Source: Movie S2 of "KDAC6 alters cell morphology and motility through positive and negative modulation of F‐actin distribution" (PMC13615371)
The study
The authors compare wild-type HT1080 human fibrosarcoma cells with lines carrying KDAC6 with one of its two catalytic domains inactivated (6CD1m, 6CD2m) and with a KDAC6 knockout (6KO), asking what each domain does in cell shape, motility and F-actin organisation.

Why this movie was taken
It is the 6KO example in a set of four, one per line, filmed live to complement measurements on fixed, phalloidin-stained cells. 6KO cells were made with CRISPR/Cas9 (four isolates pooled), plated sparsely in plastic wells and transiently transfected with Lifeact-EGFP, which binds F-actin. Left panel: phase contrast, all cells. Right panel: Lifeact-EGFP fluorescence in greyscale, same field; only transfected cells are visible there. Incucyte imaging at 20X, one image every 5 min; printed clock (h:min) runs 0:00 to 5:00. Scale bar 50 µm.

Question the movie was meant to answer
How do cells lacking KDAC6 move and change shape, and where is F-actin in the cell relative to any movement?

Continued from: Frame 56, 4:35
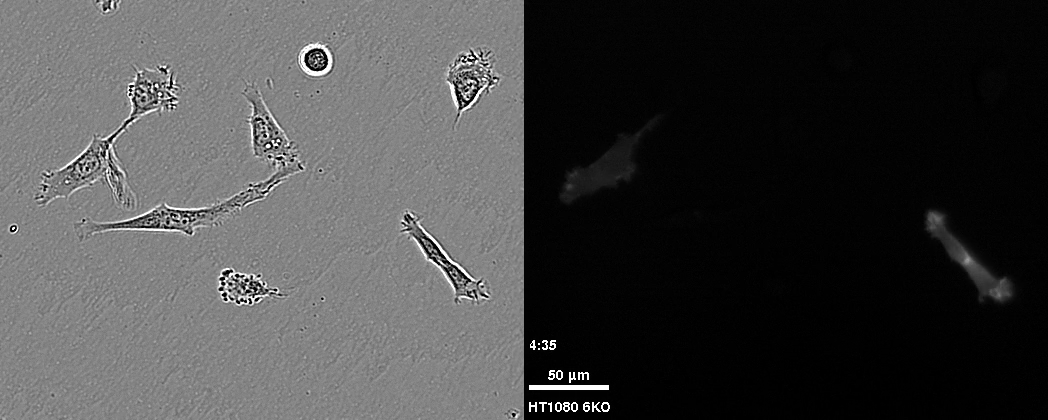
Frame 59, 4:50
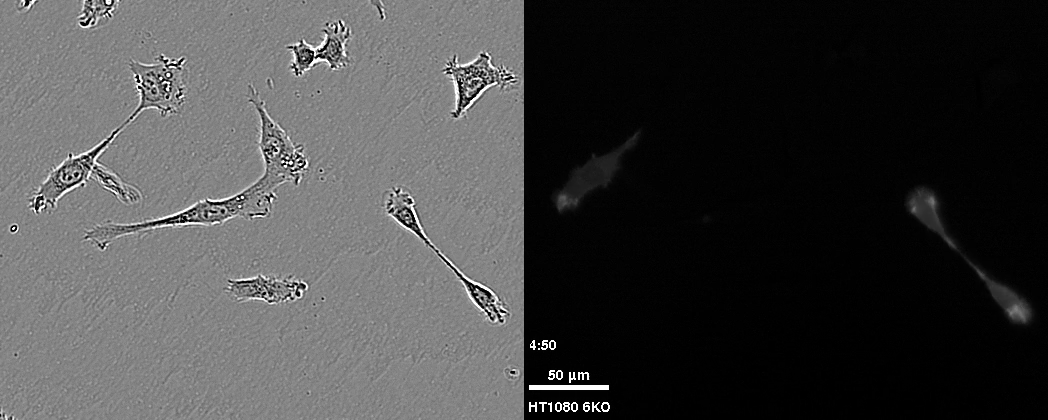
The Lifeact-bright cell's daughters now crawl apart like two migrating cells with opposite fronts. Each carries ridged F-actin at its outer pole and advances about 20 µm, stretching the pair from roughly 75 to 110 µm end to end. The midzone F-actin spot dims by 4:40, then gives way to a thin, faint bridge. This fits contractile-ring disassembly, though stretching also dilutes signal. Traction is probably drawing out the bridge, which stays intact, so abscission is not yet visible.

The rounded untransfected cell also divides: two lobes appear by 4:40 and respread with spiky margins by 4:50, confirming mitosis and showing that division does not depend on Lifeact.

The longer central cell now moves its body. Its nucleus travels about 28 µm toward the partner it touches, behind a sheet that broadens and ruffles, while the abandoned end stays out as a thin tail. The polarity reversal thus shifts the body before the rear is released.

The slower Lifeact cell withdraws its old front by about 17 µm in steady steps. Its new front advances only about 8 µm and narrows at first, with F-actin gathering there most clearly at 4:50, after most of that advance. The blebbing lower cell elongates into a smoother, blunt-ended shape from 4:45.

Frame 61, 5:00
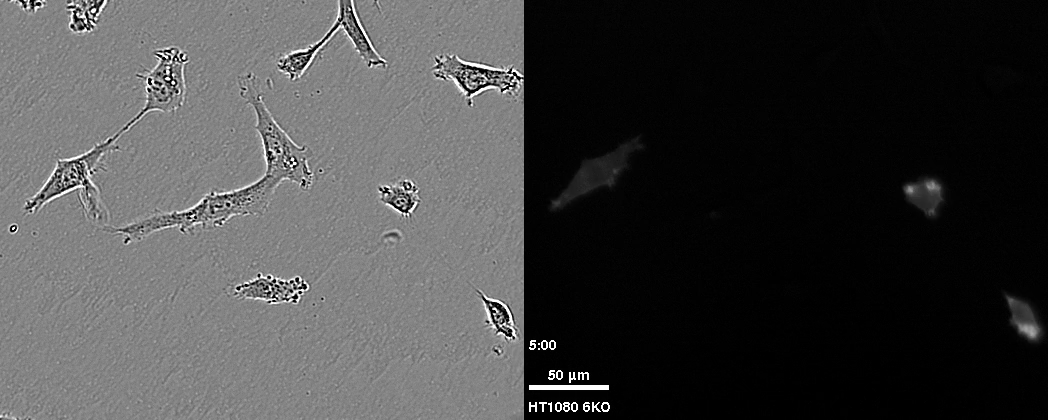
The Lifeact-bright cell's daughters separate, and their joined ends recoil like the overstretched tails seen earlier. At 4:55 Lifeact shows a gap in the bridge while phase contrast still shows a hair-thin thread, so F-actin has left the middle or is too thin to see. By 5:00 the upper daughter has drawn in about 22 µm of rear and the lower one roughly 30 µm. Parting within 40 min of the visible furrow suggests traction broke or hastened severing of the bridge: in HeLa cells abscission took about 65 min, and bridge tension delays it [PMC9730121]. Both keep F-actin at their outer poles, as bands then bright patches, but only the lower advances clearly, about 10 µm, so release again adds little at the front. The untransfected daughters also move apart, one becoming a spindle, but stay joined.

The slower Lifeact cell advances slightly, then its F-actin-rich front tapers and dims while the opposite end broadens, perhaps another reversal. The longer central cell, its body already moved, pulls in its slender tail by at least 13 µm. Round blebs return on the lower cell, so its smoother state did not last.

Overall, these KDAC6-null cells polarise, travel and divide; F-actin often marks the leading end, but a front may last two hours in one cell and less than one in another.

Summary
These KDAC6-null cells crawl by extending and ruffling one end, holding with adhesions and releasing the other, with actin remodelling at the active end. The Lifeact-bright cell leads with an F-actin-rich pole from 0:20, resolves competing lobes by 1:00, and recoils free of its neighbour by 1:20. It travels roughly 70 µm by 2:15, then stalls while F-actin shifts between flanks and poles. It rounds up from 4:00 and divides; a furrow shows at 4:20, F-actin lies between the daughters at 4:30, and they separate by 5:00. The slower Lifeact cell repeatedly reverses (around 1:00, 2:15, 3:10 and 4:00–4:35, after losing and regaining one front at 1:30–1:40), with neighbours often close by. It is slow only in net terms: sampled every 20 min, its centre covers roughly 250 µm. Untransfected cells also reverse, stretch and divide, so these behaviours do not require Lifeact. Cells pulling apart draw out strands that part abruptly (1:20, 2:10, 3:20–3:30), probably because contraction exceeds adhesion. Front advance, rear release and nuclear movement are only loosely coupled: one cell grew from about 80 to 135 µm by 4:00 while its nucleus barely moved, then reversed and carried its nucleus about 28 µm between 4:35 and 4:50.

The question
The movie answers partly. Cells without KDAC6 move as single, changeable crawlers, passing between compact, tapered, branched and spindle shapes, with frequent loss of direction. F-actin is usually brightest in a ruffled cap or fan at one pole, and during sustained travel that pole generally leads (0:20–1:15, 2:55, 3:35, and the daughters at 4:50). Enrichment is neither sufficient for travel (0:20, 2:35–3:35) nor always visible when an end extends (2:00, 3:05). The movie alone cannot say what KDAC6 loss changes. In the companion wild-type movie, the main Lifeact cell also leads with an F-actin cap and reverses it at least twice in 4 h, and neighbours also draw out strands, so none of these behaviours is peculiar to the knockout. Any difference would have to be one of degree, across many cells. Only two clear Lifeact cells and one pair of daughters are followed here, in widefield, where cell thickness adds brightness.

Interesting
First, the slower Lifeact cell shuttles along nearly one axis, its F-actin-rich end alternating (1:15, 2:15, 3:35, 4:50), and ends within about 15 µm of its start. Two stable poles may compete, or neighbours may trigger the reversals. The wild-type cell shuttles in much the same way, ending about 23 µm from its start, so confidence in a KDAC6 effect is very low. Isolated wild-type, rescued and mutant cells should be tracked on lines.

Second, new ends often extend before visible F-actin enrichment (1:40, 3:10, 3:55), although F-actin came first at 1:00. In both Lifeact cells, and in the wild-type cell, the F-actin asymmetry aligned better with movement of the past 5–20 min than with the next step, so this order is probably a general HT1080 feature. Early growth may use thin lamellipodia or pressure, with ruffles building later. Confidence is moderate for the order and low for the mechanism. Faster TIRF imaging with a membrane marker and Arp2/3 or myosin inhibition would test it.

Third, the Lifeact daughters part within about 40 min of furrowing, with recoil, and the pair present at 0:00 loses its bridge by 0:35; HeLa abscission takes about 65 min [PMC9730121]. Traction may break the bridge, or KDAC6 loss may alter midbody microtubules. Confidence is low, from two pairs without wild-type divisions for comparison. Tubulin and ESCRT-III imaging across all four lines would distinguish these.

